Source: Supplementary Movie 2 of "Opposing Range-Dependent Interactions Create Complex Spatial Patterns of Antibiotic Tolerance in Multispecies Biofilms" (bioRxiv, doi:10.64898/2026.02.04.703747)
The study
The authors grow Staphylococcus aureus (MRSA USA300) next to Pseudomonas aeruginosa in a microfluidic device and ask how neighbours and distance affect S. aureus survival of the antibiotic tobramycin.

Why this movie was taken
It is the control without P. aeruginosa; the caption describes S. aureus in the presence of S. aureus. Two paired chambers (each about 50 × 50 × 0.8 µm, holding a cell monolayer) are separated by a wall of pillars with narrow gaps that let molecules but not cells pass. Each chamber opens on its outer side to a flow channel that brings medium and carries away excess cells. Cells grew overnight, then received tobramycin (58 µg/mL, 64× MIC) with RADA for 3 h; the movie shows the time after both were removed and fresh medium returned. Grey is phase contrast; magenta is RADA, a fluorescent D-amino acid that labels the cell wall and is diluted when cells grow and divide. Imaging was every 6 min at 37 °C; the movie's exact time span is not stated. No clock or scale bar is visible in the two frames seen.

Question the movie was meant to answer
What do S. aureus cells do after tobramycin is removed when no P. aeruginosa is present?

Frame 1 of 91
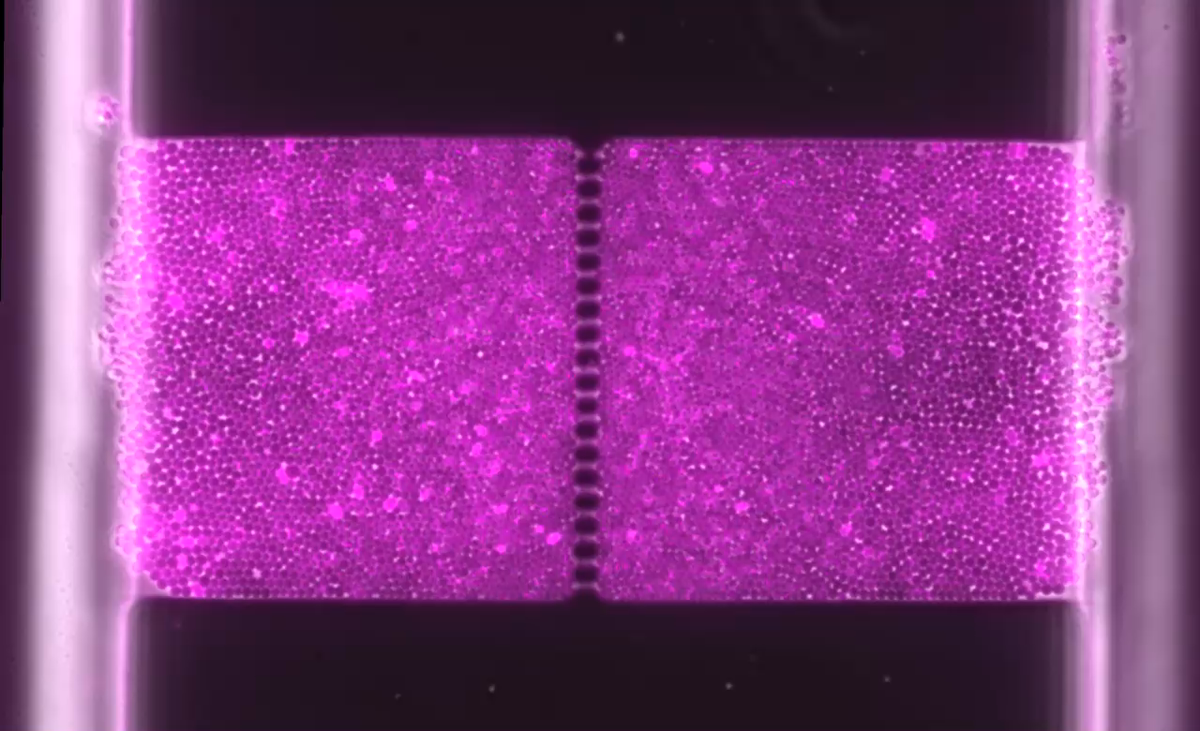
Two crowded populations of S. aureus face each other across a pillar wall that lets small molecules through but holds the cells back. In normal growth each coccus builds a septum, splits and pushes its neighbours toward the open side, where flow removes the surplus. Nutrients and oxygen enter from that side and are consumed on the way in, so cells near the pillars probably grow slowest. Cells by the channels look larger and are clearly outlined, while those deeper in are smaller and more tightly packed, which fits such a gradient.

Tobramycin binds the 30S ribosome and causes mistranslation, but its uptake needs a membrane potential, so poorly energised cells deep in the chamber might take up less and survive; that is a guess here. With the drug gone, the test is which cells, if any, regrow without P. aeruginosa.

At this starting point both chambers are full and nearly all cells carry RADA, so there is no diluted, regrowing population yet. Labelling is uneven, with scattered very bright cells or small clusters. These may have incorporated more RADA or be damaged cells that trapped dye. Intact outlines do not prove viability, because killed cocci can keep their walls. Later RADA dilution together with cell displacement would reveal growth; fading alone could be bleaching.

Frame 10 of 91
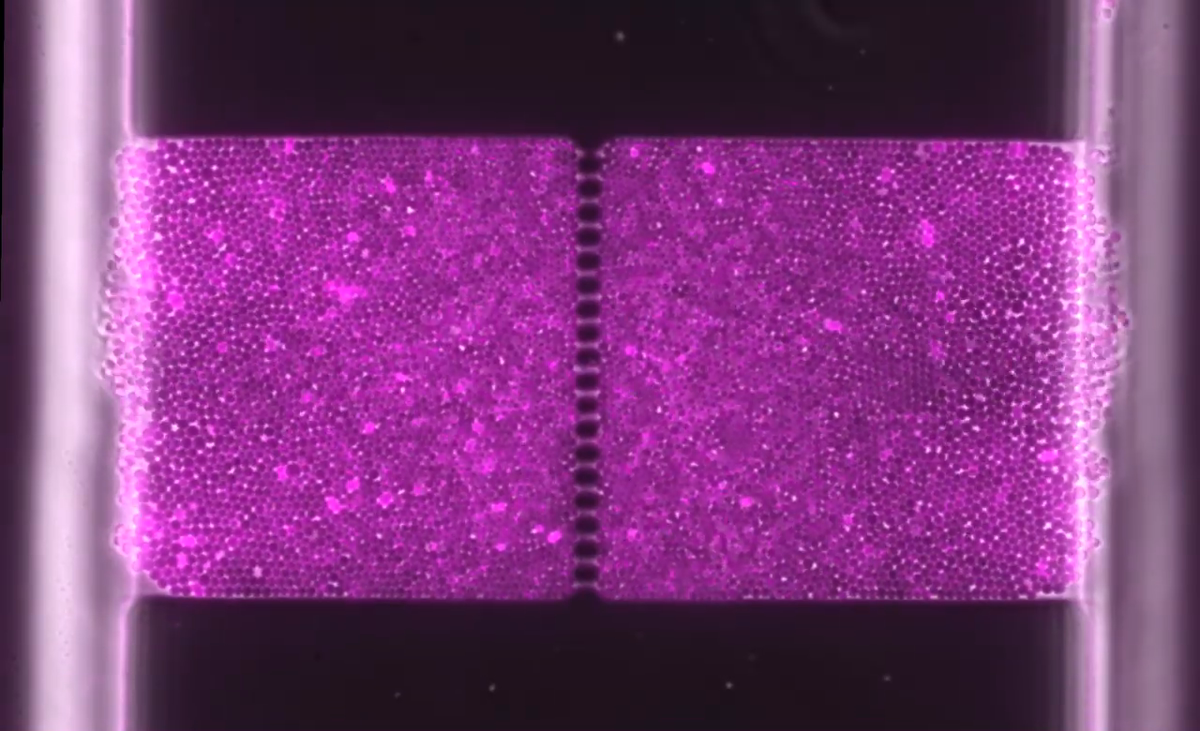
Both populations are already sliding outward in the first 54 minutes after drug removal (nine 6-minute intervals), but only in a band midway between the side walls. There, labelled cells in the outer half of the left chamber travel about three to four cell diameters, and those in the right chamber about one and a half to four. Much of this comes in short slips near 30 minutes, in both chambers at nearly the same time. Cells along the side walls and beside the pillars, and the conspicuous RADA-bright cluster in the left chamber, hardly move.

Healthy S. aureus can divide roughly every half hour, so growth could produce an outflow. Yet I cannot identify a division, and slips this abrupt fit the release of a crowded layer, with wall friction holding back the edges and flow taking cells from the mouths. Residual growth in a few cells stays possible.

RADA dims by about 12 to 17% in moving and stationary regions alike. Dilution by division should be patchy, so bleaching or loss of unbound dye explains this better. Lasting tobramycin damage to ribosomes and membranes probably keeps survivors in lag, but arrested and dead cells still look alike.

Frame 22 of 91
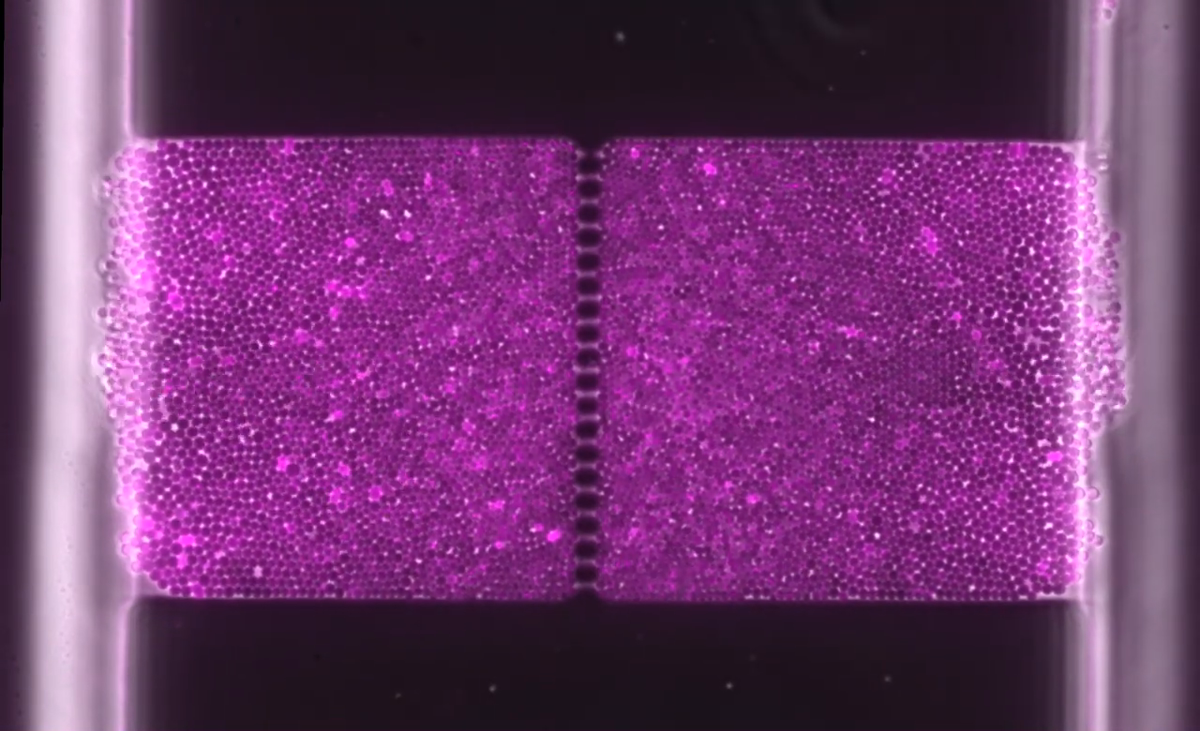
The middle bands of both populations keep sliding outward, but about two hours after drug removal nothing marks a growing population. In the left chamber, RADA-bright cells in the outer half shift several diameters toward the channel, mostly in slips near 1.8 hours, while cells near the side walls stay almost in place. The conspicuous bright cluster loosens into separate cells. In the right chamber, labelled cells in the middle band move by about one and a half to five diameters, and the mass spilling from the mouth thickens.

Over the whole interval this outflow is no faster than in the first hour. Growing cells should push harder as they multiply, whereas a crowded layer that is relaxing moves in fits and starts. Cells in the moving bands also lose RADA no faster than stationary neighbours, so the fading is probably bleaching rather than dilution by new wall. I cannot resolve any division.

Cells near the pillars remain small, packed and blurred, as if squeezed or partly overlapping. Since they hardly move while cells farther out leave, the layer between must be spreading or flattening. Limited growth or swelling at intermediate depth could still contribute.

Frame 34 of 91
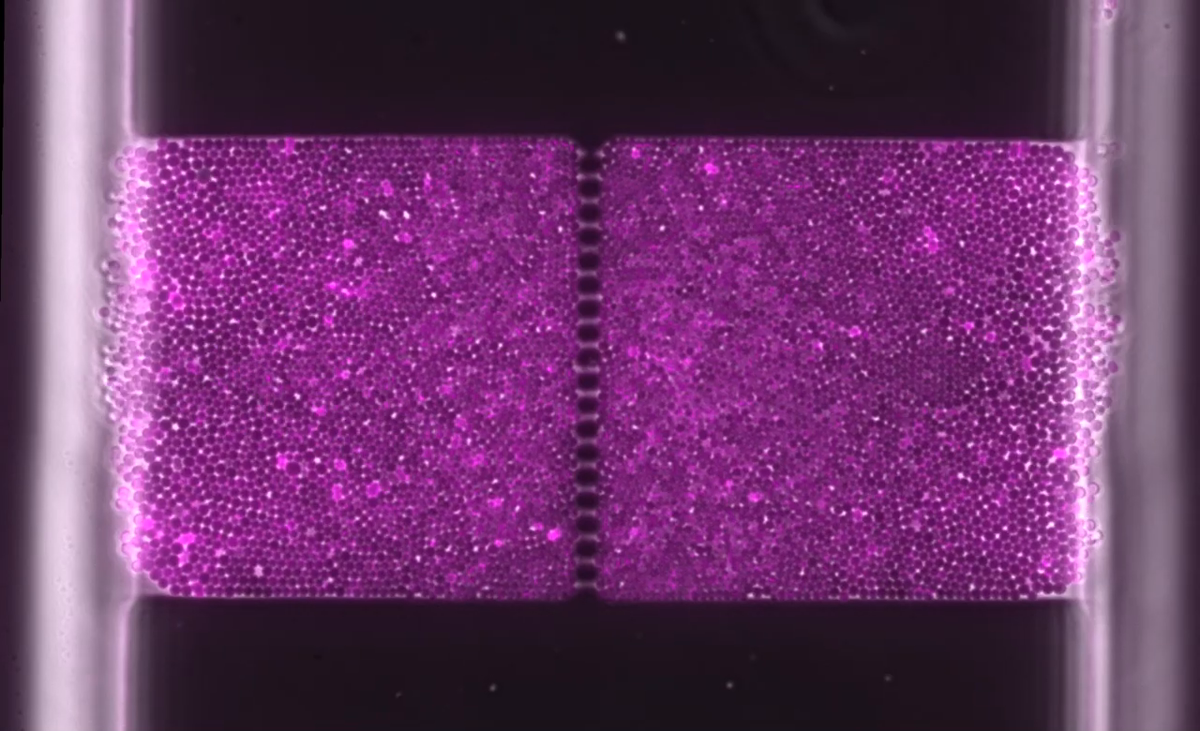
The outward creep slows about 3.3 hours after drug removal. In a band midway between the side walls, labelled cells in the outer left chamber shift about two diameters over these 72 minutes, and those in the outer right chamber about half to one. Most bright cells outside that band, including the left-hand cluster, hardly move. A population that had resumed growth would be pushing harder by now, so the slowing fits a crowded layer that is running out of stored pressure.

RADA falls by roughly 7 to 13% throughout both chambers, and the moving bands lose no more than the still edges. In the same study's movie with P. aeruginosa, a regrowing founder is already leaving a small patch nearly empty of label at this frame number; no such patch appears here. Cells near the pillars stay small and brighter overall, and I cannot resolve divisions there.

The spill on the right thins slightly, so flow is removing cells at least as fast as the chamber supplies them. Stationary cocci could be dead or still repairing tobramycin damage.

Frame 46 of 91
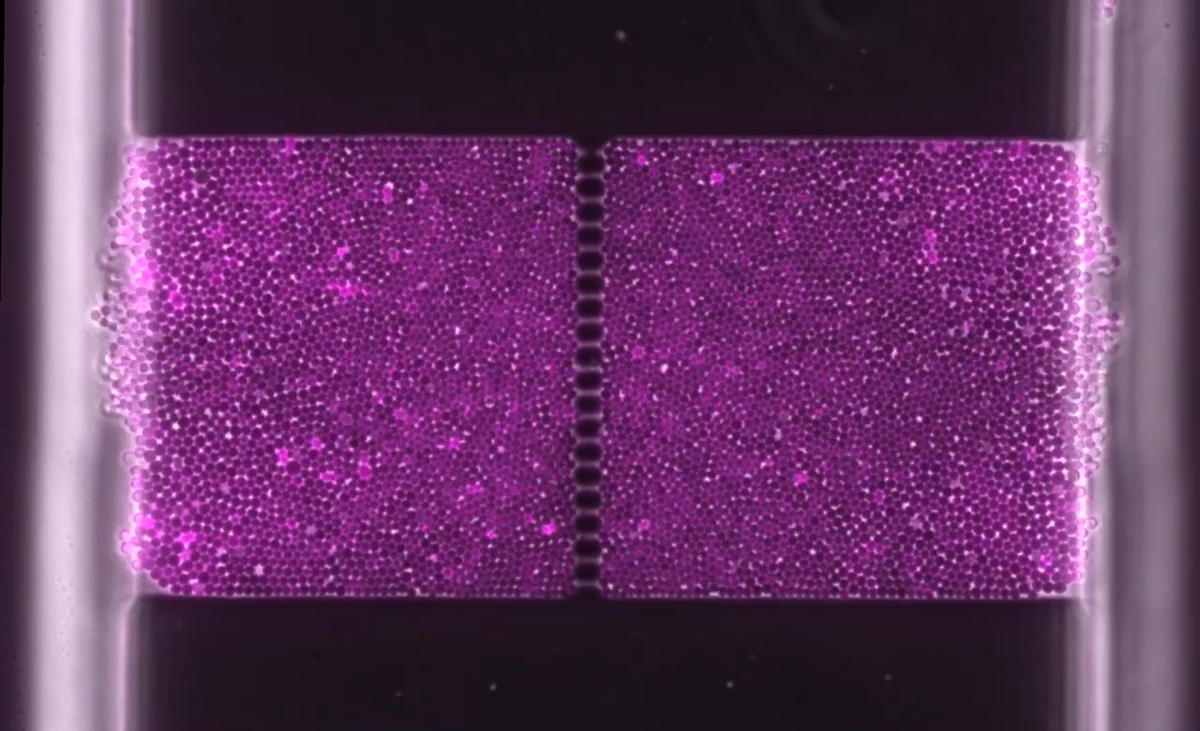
The inner right-hand population yields suddenly, about 4 hours after drug removal. After moving little for half an hour, a labelled cell deep in that chamber travels about five diameters outward within roughly 24 minutes, and a bright cell farther out in the middle band appears to cover more than ten. Both then nearly stop. Labelled cells beside the pillars barely move, so the layer stretches between them.

As it does, the blurred, RADA-rich texture gives way to distinct, dimmer cocci. RADA near the pillars drops by about 15% within 20 minutes, several times more than along the outer side walls and too quickly for dilution over several divisions. Small cells were probably squeezed or overlapping in the shallow chamber and slid into a flatter layer. Loss at the mouth, a change in channel flow or pressure, or slow cell growth could have broken the jam.

The left population follows within minutes: cells in its middle band also shift by about five diameters as its inner texture clears, less completely. The left-hand cluster and cells along the side walls remain nearly fixed. The brighter inner zones I described may therefore have been partly stacked cells, and no division is resolvable.

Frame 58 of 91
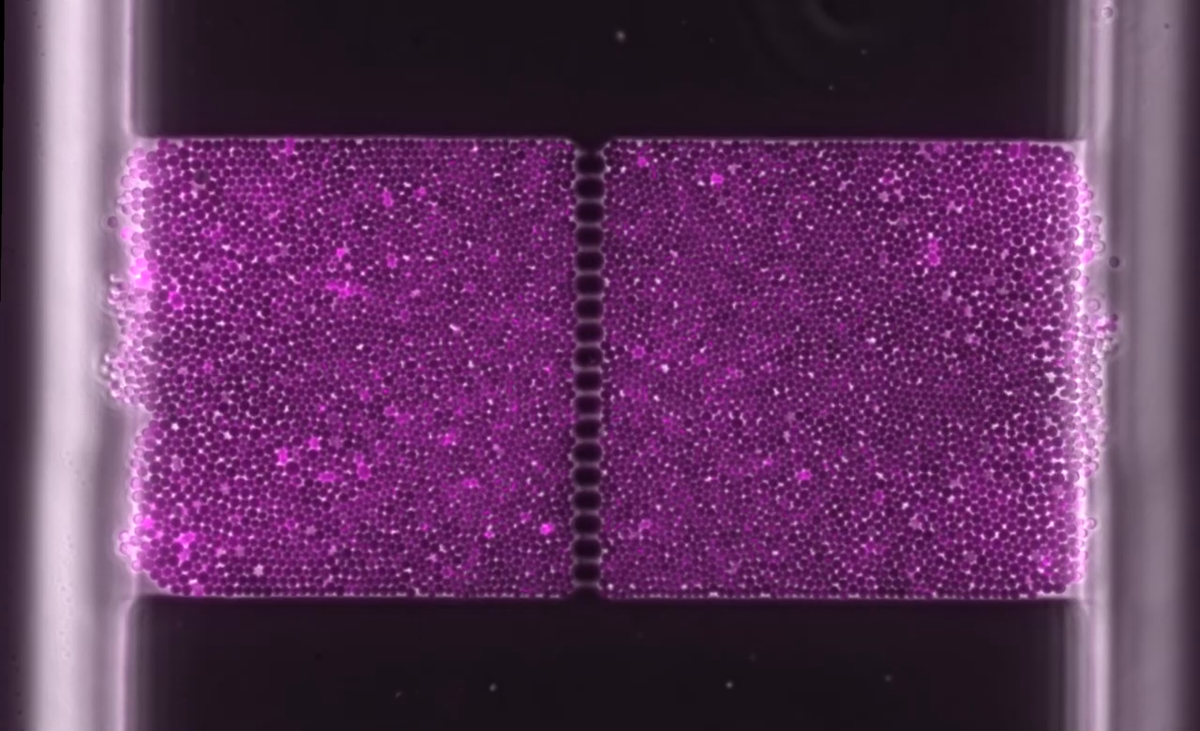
Most of the population has settled back into near-stasis about 5.7 hours after drug removal. The yielding I described did not start a sustained outflow: the left-hand cluster, bright cells nearer the pillars and most labelled cells in the right chamber move by less than about one cell diameter in 72 minutes. Only the middle bands close to the two mouths creep about a diameter. A layer that had resumed normal division would have pushed out much of its contents by now, so most cells are probably dead or still arrested.

At the left mouth, flow removes or rearranges loose cocci early in the interval; the remaining clump then changes little, so the chamber is supplying few new cells.

RADA falls slightly everywhere, and its uneven spots are shallow. In the movie with P. aeruginosa, regrowing cells by this frame number form dark patches that have lost nearly all their label, while here no patch falls to even half the chamber's typical signal. That makes a growing clone unlikely, although single slowly growing cells could be missed. Cells near the left pillars become more distinct without much displacement, so some flattening continues, and I still cannot identify a division.

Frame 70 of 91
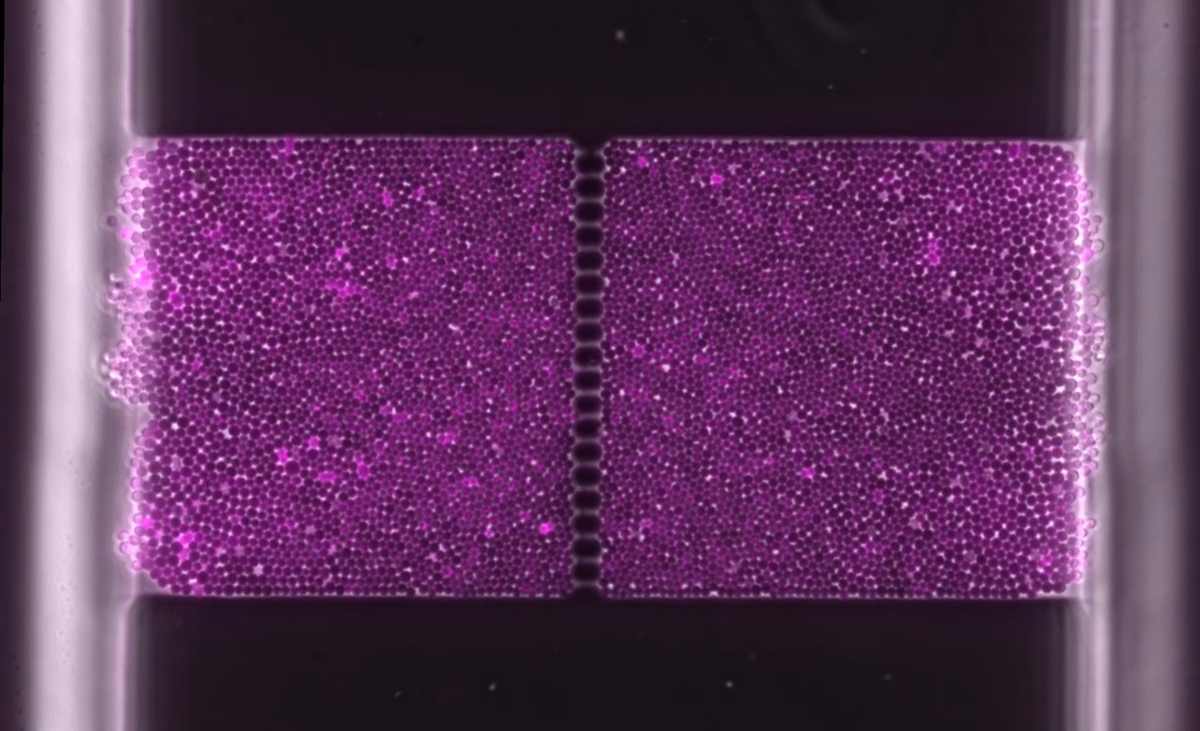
The S. aureus layer remains almost static about 6.9 hours after drug removal. The left-hand cluster, the paired bright cells near the right mouth and the labelled cells beside the pillars keep their neighbours. One labelled cell deeper in the right chamber creeps outward by only about half a cell diameter in 72 minutes. Outward movement has thus nearly died away, the opposite of what a multiplying population would do.

The main event is at the right mouth. About 6.5 hours after drug removal, the cells just inside it slip outward by roughly one diameter within 6 minutes, then stop; within the next 12 minutes flow strips a small clump from the mouth. A lone cell nearby has already gone. One brief slip beside a loosening clump fits lost support better than a push from division.

RADA dims only slightly and about equally in the slipping and still regions, which fits bleaching better than dilution. The cocci also keep their outlines, with no widespread lysis. Tobramycin blocks accurate protein synthesis rather than attacking the wall, so dead cells can probably persist as intact shells. Rare dormant survivors could be hidden among them.

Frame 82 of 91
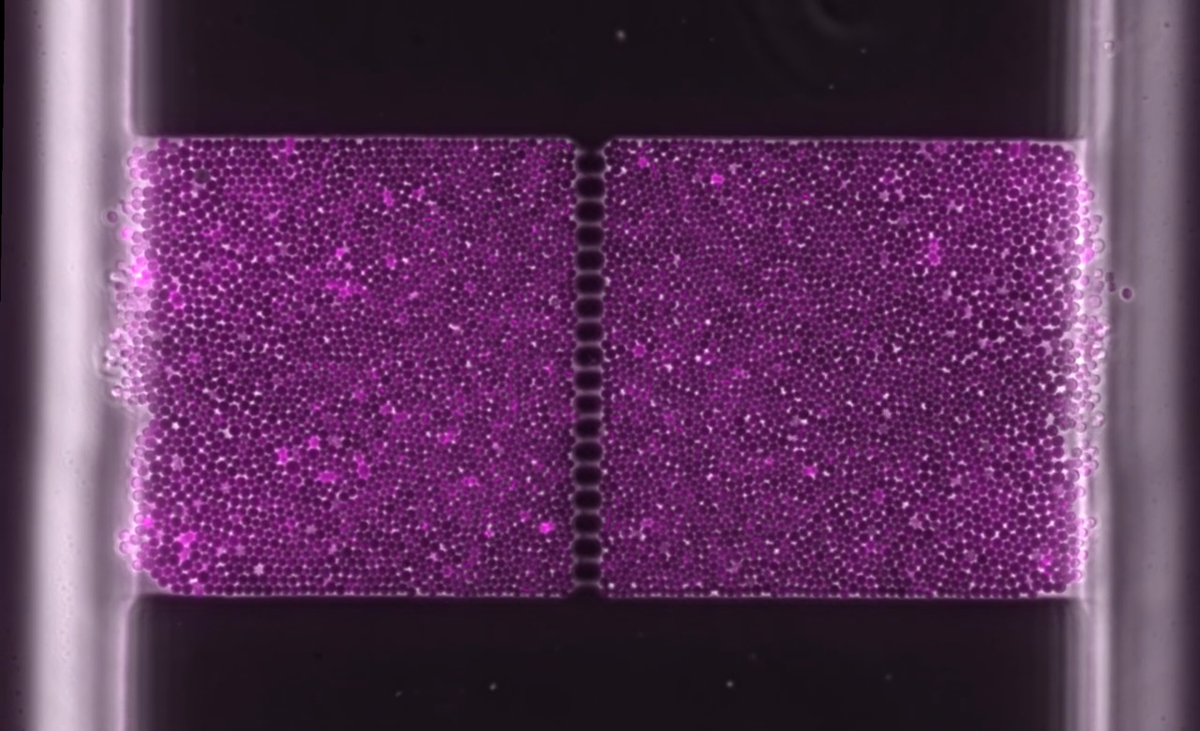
The S. aureus population is still arrested about 8.1 hours after drug removal. Throughout the left chamber, labelled cells keep their places and neighbours for the whole 72 minutes, and the loose clump at its mouth changes only a little. Many division times' worth of fresh medium have passed, so nutrient shortage alone is unlikely to hold back the well-supplied outer cells. Most were probably killed or lastingly disabled by tobramycin.

The right chamber shows only local activity. Cocci in its outer middle creep outward by about half to one diameter and rearrange, with more gaps between them, while deeper labelled cells hardly move. Cells there carry as much RADA relative to their still neighbours as before, and opening gaps are not what a growing group would make, so loosening under flow is the likelier cause. A coccus lodges in the channel beside this mouth about 7.8 hours after drug removal; it could have come from here or from upstream.

RADA is nearly unchanged, which argues against widespread division. Intact outlines still cannot separate dead cells from dormant survivors.

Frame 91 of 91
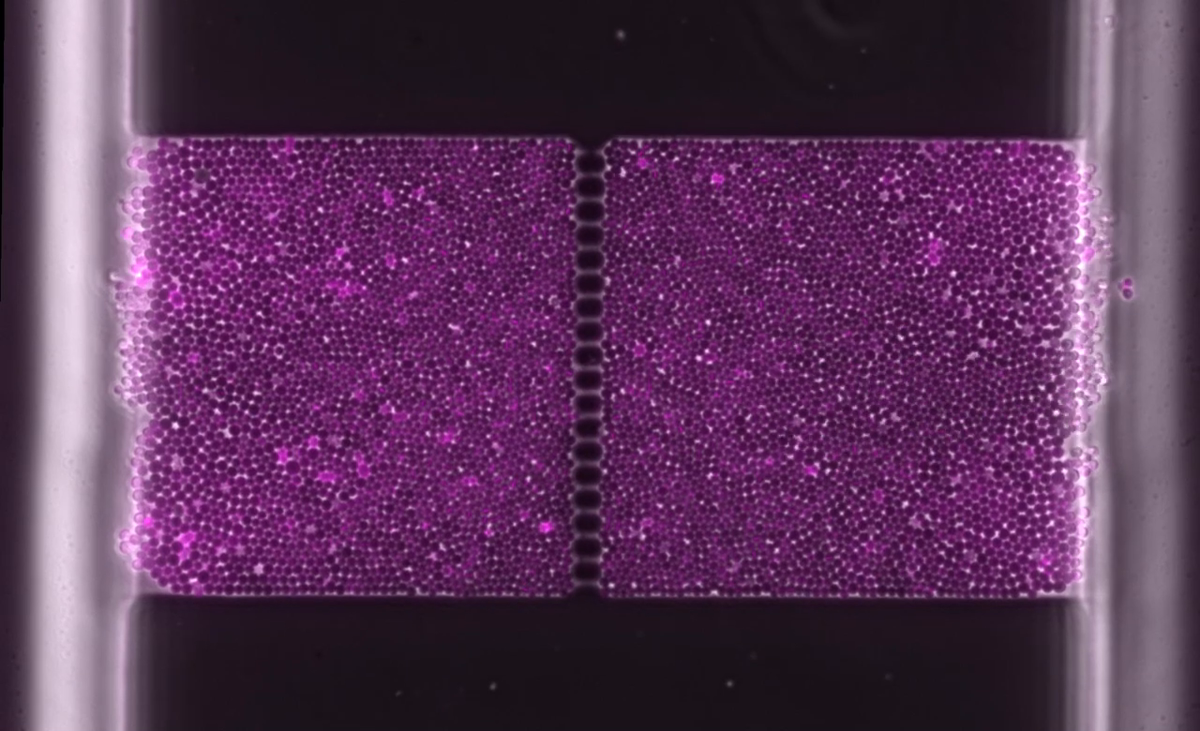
The S. aureus population ends the movie without recovering, about 9 hours after drug removal. Bright RADA-labelled cells in both chambers keep their places and neighbours, and label hardly fades, so most cells are probably dead or durably arrested after tobramycin.

The outer middle of the right chamber is still the exception. Cocci there slip outward by less than a diameter, mostly in the last 20 minutes or so, and pack more closely, closing some gaps near the mouth. They keep their label and form no dark patch, so passive settling fits better than growth.

Flow strips loose cocci from the left mouth, and the chamber does not replace them. The coccus lodged in the right channel stays single for over an hour, then gains a neighbour within the last 6 minutes. The newcomer is clearly brighter with RADA than the resident and appears in one step, so it is almost certainly a captured passing cell, not a daughter.

My opening guess that poorly energised cells near the pillars might survive gains no support, since no growing population emerged there. In this chamber pair without P. aeruginosa, then, no regrowth is detectable, although long-dormant survivors remain possible.

